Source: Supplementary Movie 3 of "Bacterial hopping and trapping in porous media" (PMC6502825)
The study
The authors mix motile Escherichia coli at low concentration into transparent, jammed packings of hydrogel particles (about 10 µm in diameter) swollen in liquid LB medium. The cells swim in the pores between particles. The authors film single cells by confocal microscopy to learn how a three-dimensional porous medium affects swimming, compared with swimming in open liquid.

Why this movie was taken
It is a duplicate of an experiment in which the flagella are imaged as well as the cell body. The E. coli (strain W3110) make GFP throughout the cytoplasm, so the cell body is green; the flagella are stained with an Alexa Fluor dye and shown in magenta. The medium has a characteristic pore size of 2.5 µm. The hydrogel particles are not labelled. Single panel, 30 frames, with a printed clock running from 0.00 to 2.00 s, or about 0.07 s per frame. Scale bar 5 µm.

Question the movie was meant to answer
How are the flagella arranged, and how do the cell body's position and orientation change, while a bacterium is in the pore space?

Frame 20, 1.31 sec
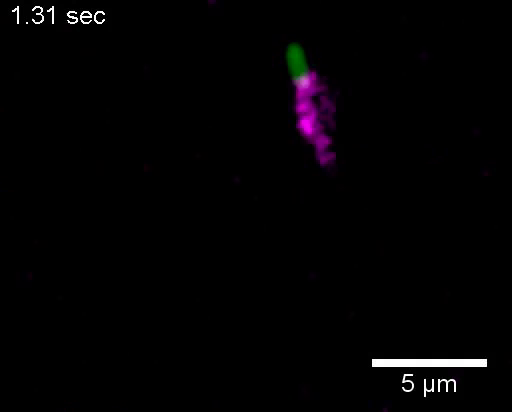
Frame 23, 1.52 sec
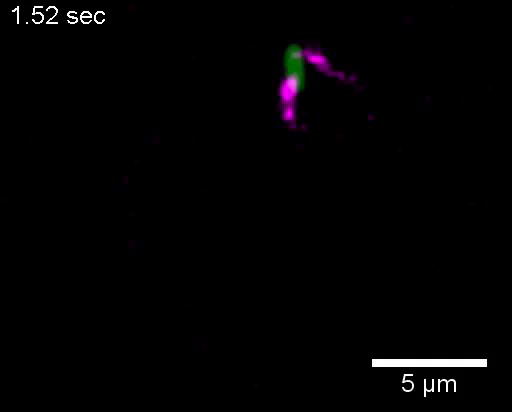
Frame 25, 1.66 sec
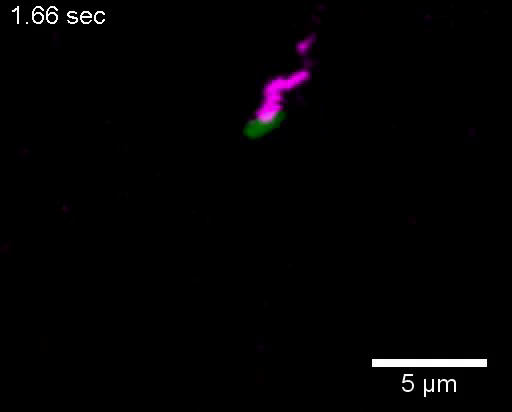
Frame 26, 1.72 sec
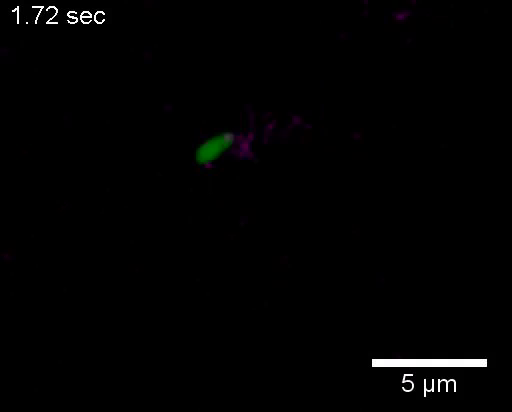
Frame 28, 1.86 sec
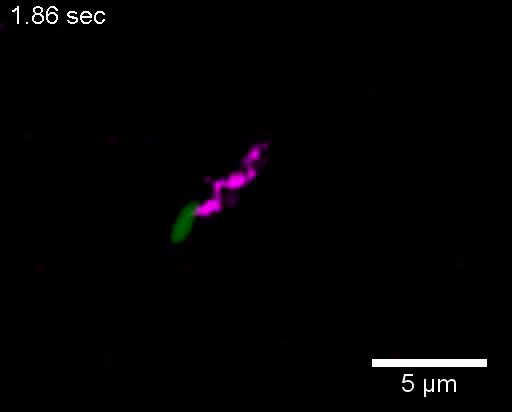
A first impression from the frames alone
The trapped cell exits by moving its bundle to the opposite end and probably exchanging its leading pole. Seen: at 1.45 s all visible filaments trail from the rear pole. At 1.52 s one group remains there while another springs sideways from beside the front pole. At 1.59 s little flagellar signal is in focus, and most of it lies over the old front half. At 1.66 s a bright bundle trails on that side and the body has left about 135° from its trapped heading, although its axis turned only about 50-55° further. Inference: the cell backs out of a dead end without a full body turn. Other work reports similar reversals in E. coli stuck to surfaces or jammed in swarms, including cells that cannot switch their motors, so the cause here (clockwise switching or passive rolling of filaments) is open. Reversal gives a pore-trapped cell an exit route different from the random reorientation expected of a tumble.

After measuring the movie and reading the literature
Trapped bacterium backs out, flagella switching ends
In both flagella-labelled escapes filmed (2 of 2, though in this movie one step is not directly seen), an E. coli stuck between gel particles very likely got free by moving its bundle of flagella to the other end and swimming out tail-first, a way of reversing already known for jammed bacteria.

The tests that would settle this finding cannot be run here: there is no pole label, no faster imaging across the decisive 69 ms, and no non-switching mutant. In Movie 3 the exchange of leading pole is therefore inferred, at about 90%, and its cause is untested.

What is seen is clear. While the cell is halted, almost all flagellar signal lies behind its rear pole. Over three frames the share on the old-front side rises from 0 to 0.27, 0.55 and 0.97, while the axis turns 76° in total, 53° of it in the last step. The cell then leaves at 39 µm/s, 139° from its trapped heading, close to the tail direction of its axis. A tuft leaving beside the old front half is plain in frame 23. Frame 24 has seven times less flagellar signal, so the transfer is only partly seen. A U-turn around a pinned pole can geometrically join frames 24 and 25, though it needs 127° in 69 ms against the turn under way.

Movie 2 shows the same manoeuvre resolved. After about 16 s in place, the filaments pass the body over about five frames, gather at the old front, and the cell leaves along its axis the opposite way. The body never turns more than 38° per frame. That makes 2 of 2 flagella-labelled exits, both chosen by the authors.

Movie 1 limits the claim. Where the axis can be followed, four exits reverse and four keep the same leading pole; other speed thresholds give 7 to 3 and 3 to 2. Reversal happens, but a preference for it is not shown, and my first, higher count did not survive the stricter test.

The paper describes unbundling and re-bundling in a different configuration. Its Fig. 3d shows the bundle pass from one side of the body to the other in Movie 2, without naming a reversal in the passages I read. Its turning angles rise toward π, but random points rise there more.

The biology is in print. Bacteria stuck in soft agar escape by flipping filaments to the other side, sometimes with the body axis unchanged, and 84 of 86 escapes followed a clockwise switch. Jammed E. coli also reverse without motor switching, and a later model treats reversal as often the only way out of narrow pores. What remains new is two filament-resolved examples in a hydrogel packing, one already pictured by the authors.

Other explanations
1. U-turn about a pinned pole between frames 24 and 25 (about 8%). For: no pole marker; with the old rear pole moving only 1.29 µm and the front pole 4.12 µm, the two frames can be joined. Against: 127° in 69 ms, opposite to the turn under way (104, 95, 81°), and flagella already beside the old front half in frames 23-24. Not applicable to Movie 2.

2. Ordinary tumble with random reorientation, the reversal being chance. This concerns cause, not pole exchange, and cannot be rejected from 2 exits. For: filaments spread, the axis turns 76°, and Movie 1 exits split 4 to 4, with no excess of reversals. Against: in both labelled cells the bundle re-forms at the opposite end, with little axis change in Movie 2.

3. Motor reversal with the bundle left in place, pulling the cell (<2%). Against: the flagella trail behind the moving cell.

4. Artefact of focus, channel delay or splice (<2%). Against: GFP brightness nearly steady, clock regular. Channel delay may distort the overlap in frame 25 but would not move the bundle to the other pole.

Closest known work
Nearest: PMC5703839 (2017, opened). Same: bacteria stuck in dead ends of 0.3% soft agar escape by flipping the filament to the other side; 'in some cases, the body maintains the same orientation, but the direction of motion is reversed'; 84 of 86 escapes followed a switch to clockwise rotation. Multi-filament E. coli HCB1737 also flipped filaments to the opposite side. Differs: mostly single-filament Salmonella, agar or liquid crystal rather than jammed hydrogel particles.

PMC7326100 (2020, opened). Same: jammed E. coli back out head-to-tail, filaments moving from tail to head, with or without body rotation; cites earlier wild-type swarm work. Differs: swarm or quasi-2D, ΔcheY.

PMC8648790 (2021, opened). Same: uses run-reverse motion for bacteria in porous media because 'often the only way to escape narrow pores is by reversing the swimming direction', citing its refs 4 and 5, which it gives elsewhere for the hop-and-trap experiments. Differs: simulation.

PMC12205082 (2025, opened). Same: P. putida in agar escape 'often via a reversal'. Differs: polar flagella.

Abstracts only: PMC7522084 (forward-and-backward swimming E. coli); PMC13188907 (P. aeruginosa flagella swinging between pores).

Left as new: only a filament-resolved example, 2 cells, of multi-filament E. coli W3110 in a 3D hydrogel packing, one of them already pictured in the source paper's Fig. 3d.

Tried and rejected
GFP brightness and pole shape as a natural pole marker in Movie 3: no usable difference across frames 24-25. The argument that a U-turn needs an impossible displacement: rejected, a pivot needs only 1.29 µm at the pinned pole. First Movie 1 count (7 of 12, 7 of 11, 10 of 13 reversals): inflated by steps turning more than 60° in 0.1 s; replaced by the strict count of 4 to 4 with 2-4 ambiguous. The rise toward π in Fig. 3c: random points rise more. Tests that could not be run: pole label, faster imaging, ΔcheY comparison, motor direction.

